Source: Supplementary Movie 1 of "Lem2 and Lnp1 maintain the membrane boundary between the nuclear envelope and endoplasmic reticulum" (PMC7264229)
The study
The authors work with living fission yeast (Schizosaccharomyces pombe) and ask what two conserved membrane proteins, Lem2 (inner nuclear membrane) and Lnp1 (endoplasmic reticulum membrane), do for the nuclear envelope and ER. They compare cells lacking one or both proteins with wild type.

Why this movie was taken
It follows a nuclear protein reporter in growing cells lacking both Lem2 and Lnp1 (lem2Δ lnp1Δ); companion movies show wild type and each single mutant. Green is GFP-GST-NLS, a GFP fusion carrying a nuclear localization signal. Magenta shows two mCherry markers in the same colour: Ish1-mCherry, which marks the nuclear envelope, and Atb2-mCherry, which marks the mitotic spindle. There is one panel. Each frame is a maximum-intensity projection of optical sections 1 µm apart, after denoising and deconvolution. Frames are 5 min apart; the printed clock (h:min:s) runs from 00:00:00 to 05:20:00. Scale bar 10 µm.

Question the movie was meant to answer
Where is the nuclear reporter in each cell over time, in interphase and in mitosis, and does its distribution between nucleus and cytoplasm change?

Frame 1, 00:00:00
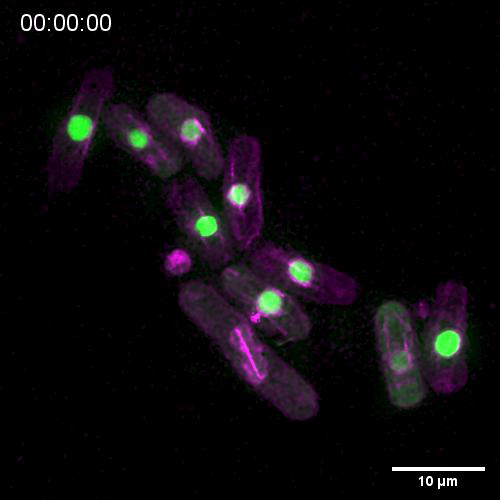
These fission yeast keep their genome behind a nuclear envelope that is continuous with the ER and normally stays largely closed through mitosis, with the spindle elongating inside the nucleus. GFP-GST-NLS tests that barrier. Importins carry it in through nuclear pores, and the dimerizing GST tag should make it too bulky to diffuse back out readily, so its nuclear concentration reflects import balanced against leakage. In other work, Lem2 recruits membrane-sealing ESCRT-III to ruptures (PMC11253665), and Lem2 with Lnp1, an ER-junction protein, restrains membrane flow between ER and envelope (PMC6478680). Both are missing here, so the movie probes whether the envelope can still hold its contents.

About half of the interphase nuclei are clearly retaining them, filled and in places rimmed by Ish1 above a dim cytoplasm. Others are partly leaky. The large central nucleus is full, but its cytoplasm is already raised, and of the two neighbours near the top the right-hand one has a dimmer nucleus and a brighter cytoplasm. The pale cell beside the far-right one is worst, with only slight enrichment and no spindle. One cell is in mitosis, with an Atb2-marked spindle about 6 µm long inside an elongated Ish1 outline, probably early anaphase B, and its faint reporter is no higher in the nucleus than outside. Leaky envelopes would explain all of these, but impaired import is also possible, and low expression makes the mitotic cell harder to judge.

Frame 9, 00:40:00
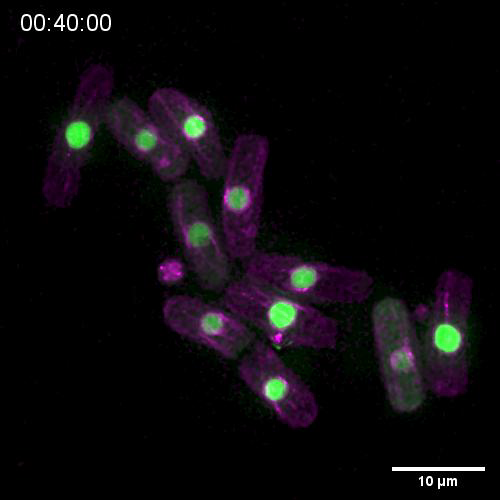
Nuclear containment is failing and recovering in interphase, so the loss does not depend on mitosis. Beside the dividing cell, the spindle-free central cell lost much of its nuclear reporter by 5 min as its cytoplasm brightened, yet its nucleus had refilled by 15 min. Two others, still full at 25 min, had leaked by 35 min and remain only partly enriched. The right-hand cell near the top dimmed around 15 to 20 min, then refilled by 40 min. Such abrupt transfer into the cytoplasm, followed by refilling, fits transient envelope rupture and resealing better than failed import alone, although no hole is resolved. Without Lem2 and Lnp1, membrane supply or sealing is probably unreliable.

The mitotic cell's spindle reached about 9 µm by 5 min and was gone by 10 min, leaving microtubules at the division site. Both daughters re-imported reporter, the lower one faster, so their earlier loss was reversible. The pale cell cycles fastest: partly filled from 5 to 15 min, emptied by 20 min, full at 30 min and emptied again by 35 min. Its import therefore works, and its barrier keeps failing.

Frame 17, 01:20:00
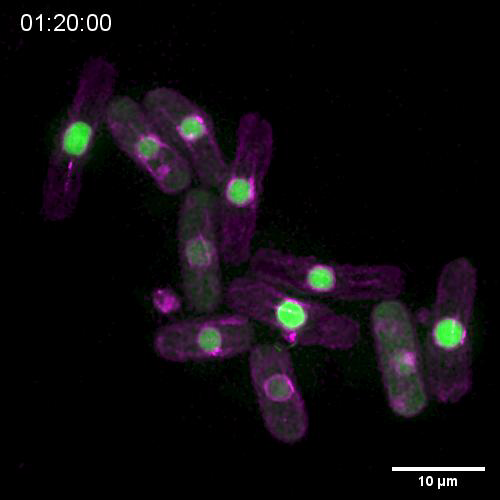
Rupture and repair are now cycling in individual interphase nuclei, with repair varying from cell to cell. The large central cell shows a full cycle: still full at 00:45, it spilled reporter into its cytoplasm from 00:50, was most depleted at 01:00 and had regained most of it by 01:05; after a smaller dip at 01:15 it is full again, its cytoplasm cleared. A rebound within five minutes fits a breach that closes and lets import through the pores recapture the reporter. The far-left nucleus dims only at 00:50, with a faint cytoplasmic gain, so some whole cycles fit within ten minutes. By contrast, the cell below the central one lost most of its reporter between 00:40 and 00:45 and has stayed depleted for 35 min, so its hole probably remains open or keeps reopening. Its Ish1 rim still looks round and continuous, arguing for a small local defect rather than envelope disassembly.

The pale cell partly refilled from 00:45 to 00:55 and lost its reporter again by 01:00, and the right-hand cell near the top, full at 00:40, had leaked by 00:45. The lower-left cell likewise refilled, then leaked. Recurrence suggests weak repairs or persistent membrane stress. Three nuclei stayed well filled throughout, so failure seems sporadic. No elongating anaphase spindle accompanies these losses.

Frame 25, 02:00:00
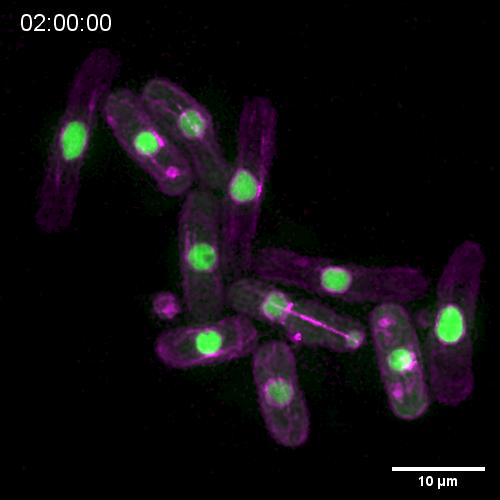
Mitosis is now straining the envelope: the central cell's nucleus holds its reporter through early mitosis, then fails as the spindle elongates. A short Atb2 spindle formed inside a full nucleus by 01:35 and had pushed it into a point by 01:45, still with little leakage. By 01:55 the spindle had lengthened and reporter had flooded the cytoplasm. Entry into mitosis therefore did not breach this envelope; dividing one nucleus into two demands extra membrane, and without Lem2 and Lnp1 supply or sealing probably lags. By 02:00 the roughly 9 µm spindle joins conspicuously unequal daughters, the smaller at the cell tip, suggesting uneven partitioning of membrane, and perhaps chromatin, which is unlabelled.

Interphase repair continues. The long-equalized cell left of centre refilled between 01:45 and 01:55, while the lower cell recovered only partly. The pale cell refilled by 01:45, dipped by 01:55, then recovered within five minutes, so some resealing is fast but not durable.

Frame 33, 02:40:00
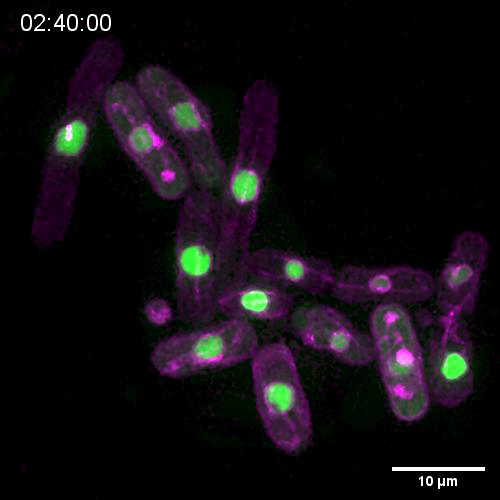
Two more cells divide, showing that spindle elongation need not breach the envelope at once. In the horizontal cell, the nucleus held its reporter at 02:05 but dimmed by 02:15 as the spindle stretched it; only one daughter has clearly refilled by 02:40. The far-right cell kept a strong signal in its elongated nucleus at 02:20. By 02:25 its upper daughter was dimmer than its bright sister, and by 02:40 it is largely depleted and misshapen. Separation or envelope closure may therefore be another weak point, and sisters can fare differently.

Interphase failure can be as abrupt as anything in mitosis. The nucleus left of centre, well filled at 02:05, had emptied into its cytoplasm at 02:10 and was full again at 02:15, so a breach can open and be repaired within ten minutes. The earlier unequal daughters both recovered, but the smaller one remains unstable: it refilled by 02:35, then lost reporter within five minutes. The pale cell emptied by 02:05, refilled by 02:15 and emptied again by 02:20; the upper-left cell, filled at 02:00, has been leaky since 02:05. Both carry dense Ish1 patches beside the nucleus, possibly misfolded or excess membrane, although a causal link is unproven. The lower cell has slowly refilled. The far-left nucleus now contains a short, bright bar, probably a new spindle, with its reporter retained.

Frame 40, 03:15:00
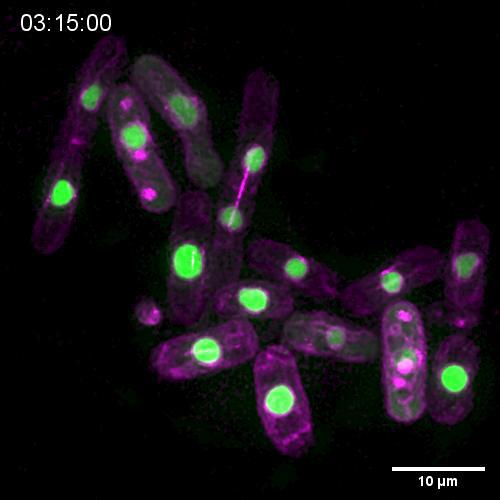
Two more anaphases differ in how much reporter their nuclei keep, so spindle stretching challenges this envelope without a fixed outcome. The far-left cell confirms its spindle: its elongated nucleus was still bright at 02:45, but by 02:50, with the spindle about 7 µm long, both daughter nuclei had lost most of their reporter. The lower had largely refilled by 02:55, while the upper fell further at 03:00 before a partial rise from 03:10. The cytoplasm was already dark by then, so the first daughter to reseal probably captured most of a shared pool, leaving its sister little to import. In the upper central cell, a spindle formed by 03:05 and is about 7 µm long at 03:15, yet both daughters remain clearly enriched, though dimmer.

In interphase, the left-of-centre nucleus leaks again at 02:45, its cytoplasm brightening, and is full by 02:50. Delayed repair is also succeeding: the horizontal cell's depleted daughter has refilled, and the far-right depleted daughter has partly recovered and become rounder. The upper-left cell has refilled after a prolonged leak despite persistent Ish1 patches, so these do not by themselves prevent recovery. Its right-hand neighbour is leakier and has narrowed to a neck below its nucleus. The pale cell stays leaky, with modest enrichment. Intermittent bars across other round nuclei are probably overlying interphase microtubules in projection.

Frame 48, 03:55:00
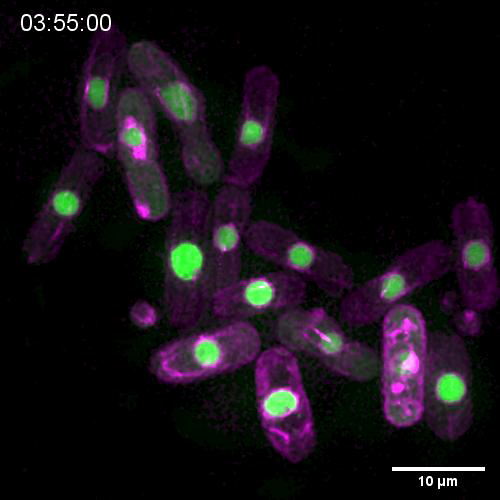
Separation of the daughters exposes another sister difference. In the upper central cell, the spindle was gone by 03:20, with microtubules at the division site; the upper nucleus stayed enriched while the lower dimmed, then refilled by 03:40. Import therefore still works once containment returns. The far-right depleted daughter is now round and enriched over a clear cytoplasm, though still dimmer than its sister, as expected if it inherited or recaptured less reporter.

The upper-left cell relapses in steps: its nucleus dims at 03:40, is full at 03:45, loses most of its reporter by 03:50 and is partly refilled in a smaller outline by 03:55. Dense Ish1 material now presses against both sides of this nucleus, perhaps membrane gathered around a failing envelope. Its right-hand neighbour has constricted to a narrow neck, leaving a lower bulb with diffuse reporter but no visible nucleus, while its single, elongated nucleus stays above the neck. No elongated spindle preceded this, so that cell may be attempting cytokinesis without having divided its nucleus. The pale cell remains leaky as Ish1 accumulates through its cytoplasm.

The large nucleus left of centre stays full; its transient bar ran beyond the envelope at 03:30, supporting a cytoplasmic microtubule. A short bar beside the leaky nucleus right of centre is ambiguous.

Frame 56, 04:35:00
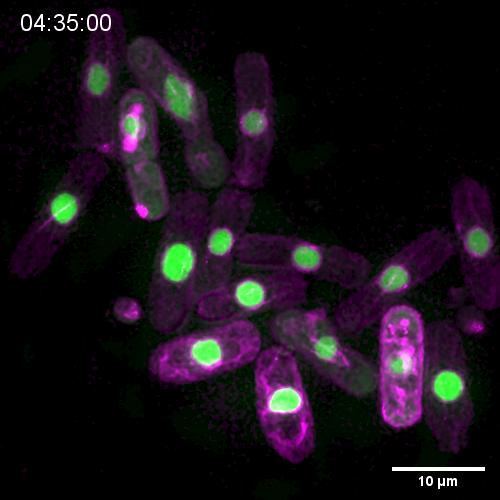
Envelope failure continues as separate interphase events, and repair time is what differs. The far-left lower cell's nucleus had dimmed by 04:00, stayed depleted through 04:10, then refilled by 04:15. The lower-left cell spilled reporter into its cytoplasm by 04:15 but had largely refilled by 04:20. The upper sister from the earlier upper-central division, which had kept its contents, dimmed by 04:15 and is only beginning to recover, so escaping leakage at division does not protect a nucleus later. Rapid refilling elsewhere argues that import remains competent; slower cases probably have breaches that persist or reopen.

The upper-left Ish1-laden nucleus refilled by 04:10 and then faded, still flanked by dense Ish1, and from 04:25 a septum-like line crosses the cell below it. The lower half holds diffuse reporter but no filled nucleus. Its right-hand neighbour keeps one elongated nucleus above its neck, and the bulb beyond contains a faint Ish1/Atb2 structure but no reporter-filled nucleus. Both cells may therefore be dividing without segregating their nuclei. The cell right of centre is full at 04:25 but dips at 04:30; its bar never lengthens into a clear anaphase spindle. The pale cell refills at 04:00 to 04:05, then settles back to partial enrichment, loaded with Ish1.

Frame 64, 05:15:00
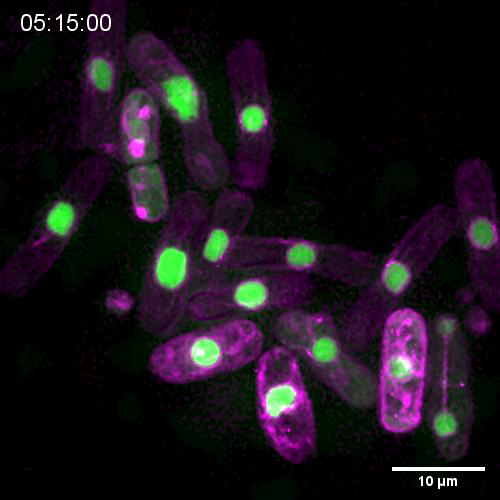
The far-right lower cell's envelope flickers open and shut as it enters mitosis, before its spindle elongates. Its nucleus dims at 04:50 as the cytoplasm brightens, with no spindle visible, is full again at 04:55 beside a short Atb2 bar, dims more strongly at 05:00 and has refilled once more by 05:05. In other work, spindle pole bodies enter the envelope through local openings around late G2 and mitotic entry (PMC5981266), so poorly sealed insertion sites are one possible leak, though non-mitotic nuclei flicker the same way. Import stays quick enough to refill a nucleus in five minutes even with a spindle inside. By 05:10 the nucleus has stretched into a dimmer but enriched rod, and by 05:15 a spindle about 10 µm long joins unequal daughters, the lower retaining reporter and the upper weakly enriched.

Interphase repair is also rapid: the top cell's upper-sister nucleus and the one right of centre had almost emptied at 04:40, yet both had refilled by 04:50, though the latter dipped again at 05:05. The bottom central nucleus grows irregular while staying full, so distortion alone does not mean rupture. The upper-left Ish1-laden cell is now split by a septum, neither half with a well-filled nucleus. Its neighbour's undivided nucleus brightens while cytoplasm on both sides of the neck dims together, so its two compartments probably still share cytoplasm.

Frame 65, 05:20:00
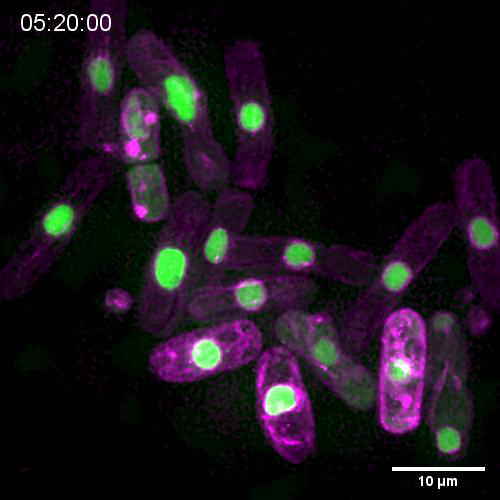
The far-right lower cell has completed anaphase without restoring containment in both daughters. Its spindle is gone within five minutes, leaving microtubules near mid-cell, and its nuclei now lie about 13 µm apart, up from 11 µm. The lower daughter stays enriched, while the upper, close to its tip, remains barely above the cytoplasm, so ending spindle tension has not yet let it refill. Its envelope may still be open, or import may simply need longer, especially if its sister is taking up most of the shared reporter.

Two interphase nuclei are losing reporter over the same interval. The nucleus right of centre, well filled five minutes earlier, dims again above an already raised cytoplasm, so its latest repair did not last. The central horizontal cell's nucleus also fades, with slight cytoplasmic gain, inside an Ish1 rim that still looks continuous, again suggesting a small breach. The irregular bottom nucleus rounds up while staying full. The movie therefore ends with most nuclei filled but containment still intermittent: without Lem2 and Lnp1, these envelopes can recover, but often not durably.

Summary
Importins concentrate GFP-GST-NLS in the fission yeast nucleus, and an intact envelope keeps it there, so nuclear signal reports import balanced against leakage. Without Lem2 and Lnp1, most nuclei are filled at most moments, but containment repeatedly fails and returns. In interphase, reporter spills into the cytoplasm within about 5 to 15 min, then the nucleus refills in anything from five minutes to nearly two hours. The left-of-centre nucleus emptied and refilled between 02:05 and 02:15; the central one was lowest at 01:00 and mostly refilled by 01:05; the lower cell, depleted by 00:45, recovered partly and was full only by 02:40. Mitosis adds strain: reporter escaped as spindles elongated at 01:55 and 02:50, and one nucleus leaked and refilled twice between 04:50 and 05:05 before its spindle elongated. The anaphase at 03:15 retained much of its reporter, and most depleted daughters later refilled, so import still works. Some repairs fail again, and the pale cell relapsed repeatedly. Transient rupture with unreliable resealing best explains this, consistent with known roles of Lem2 in ESCRT-III recruitment (PMC11253665) and of Lem2 and Lnp1 in limiting membrane flow (PMC6478680), although no hole was resolved.

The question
In interphase the reporter is mainly nuclear, but individual nuclei lose it to the cytoplasm and often regain it without a visible anaphase spindle (00:45–01:20, 02:05–02:15, 04:35–04:50). In mitosis it is retained early in some cells, then commonly lost to varying degrees during spindle elongation or daughter separation (01:45–02:00, 02:45–02:50, 05:10–05:20); daughters usually re-import it, often unequally. In the companion movies of wild type, lem2Δ and lnp1Δ, no comparable cytoplasmic spilling and refilling is apparent, so the repeated interphase leak appears only when both proteins are missing. One lem2Δ daughter did dim as anaphase ended and stayed dim, so uneven mitotic loss may not need both deletions. The cause is answered only partly: five-minute sampling misses brief events, the brightest nuclei are near display saturation, which hides small losses, and import was not measured separately. A barrier can also fail with the membrane intact, as in the virtual envelope breakdown of fission yeast meiosis (PMC4735346).

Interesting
Sister nuclei differ in size and recovery (02:00, 02:15–02:40, 02:50–03:15, 05:15–05:20). After the 02:50 anaphase, the lower sister filled first while the upper fell further over an already dark cytoplasm, suggesting that the first nucleus to reseal captures the shared pool. I am confident of the difference, less so of its cause; membrane, pores or chromatin may also be partitioned unevenly. Labelling histones and nucleoporins, and photobleaching one sister, would separate these possibilities.

Two upper-left cells attempt division with reporter-filled nuclear signal on one side only. The right-hand one narrows to a neck from about 03:00 but probably keeps shared cytoplasm; the Ish1-laden one forms a septum from 04:25. Cytokinesis may proceed without nuclear segregation, which I hold with moderate confidence; a leaky nucleus could be hidden. DNA, septum and spindle-pole markers would test it.

Ish1 accumulates in the chronically leaky pale cell and in the upper-left cell, suggesting membrane overgrowth, protein mislocalization or declining health. Yet the bottom cell gains strong Ish1 outside its nucleus while staying full from 02:40 onward, and the lower-left cell does so with only brief leaks, so accumulation alone does not cause leakage. The build-up is clear, its meaning uncertain. Independent ER and lipid markers, electron microscopy and a viability dye could distinguish these explanations.

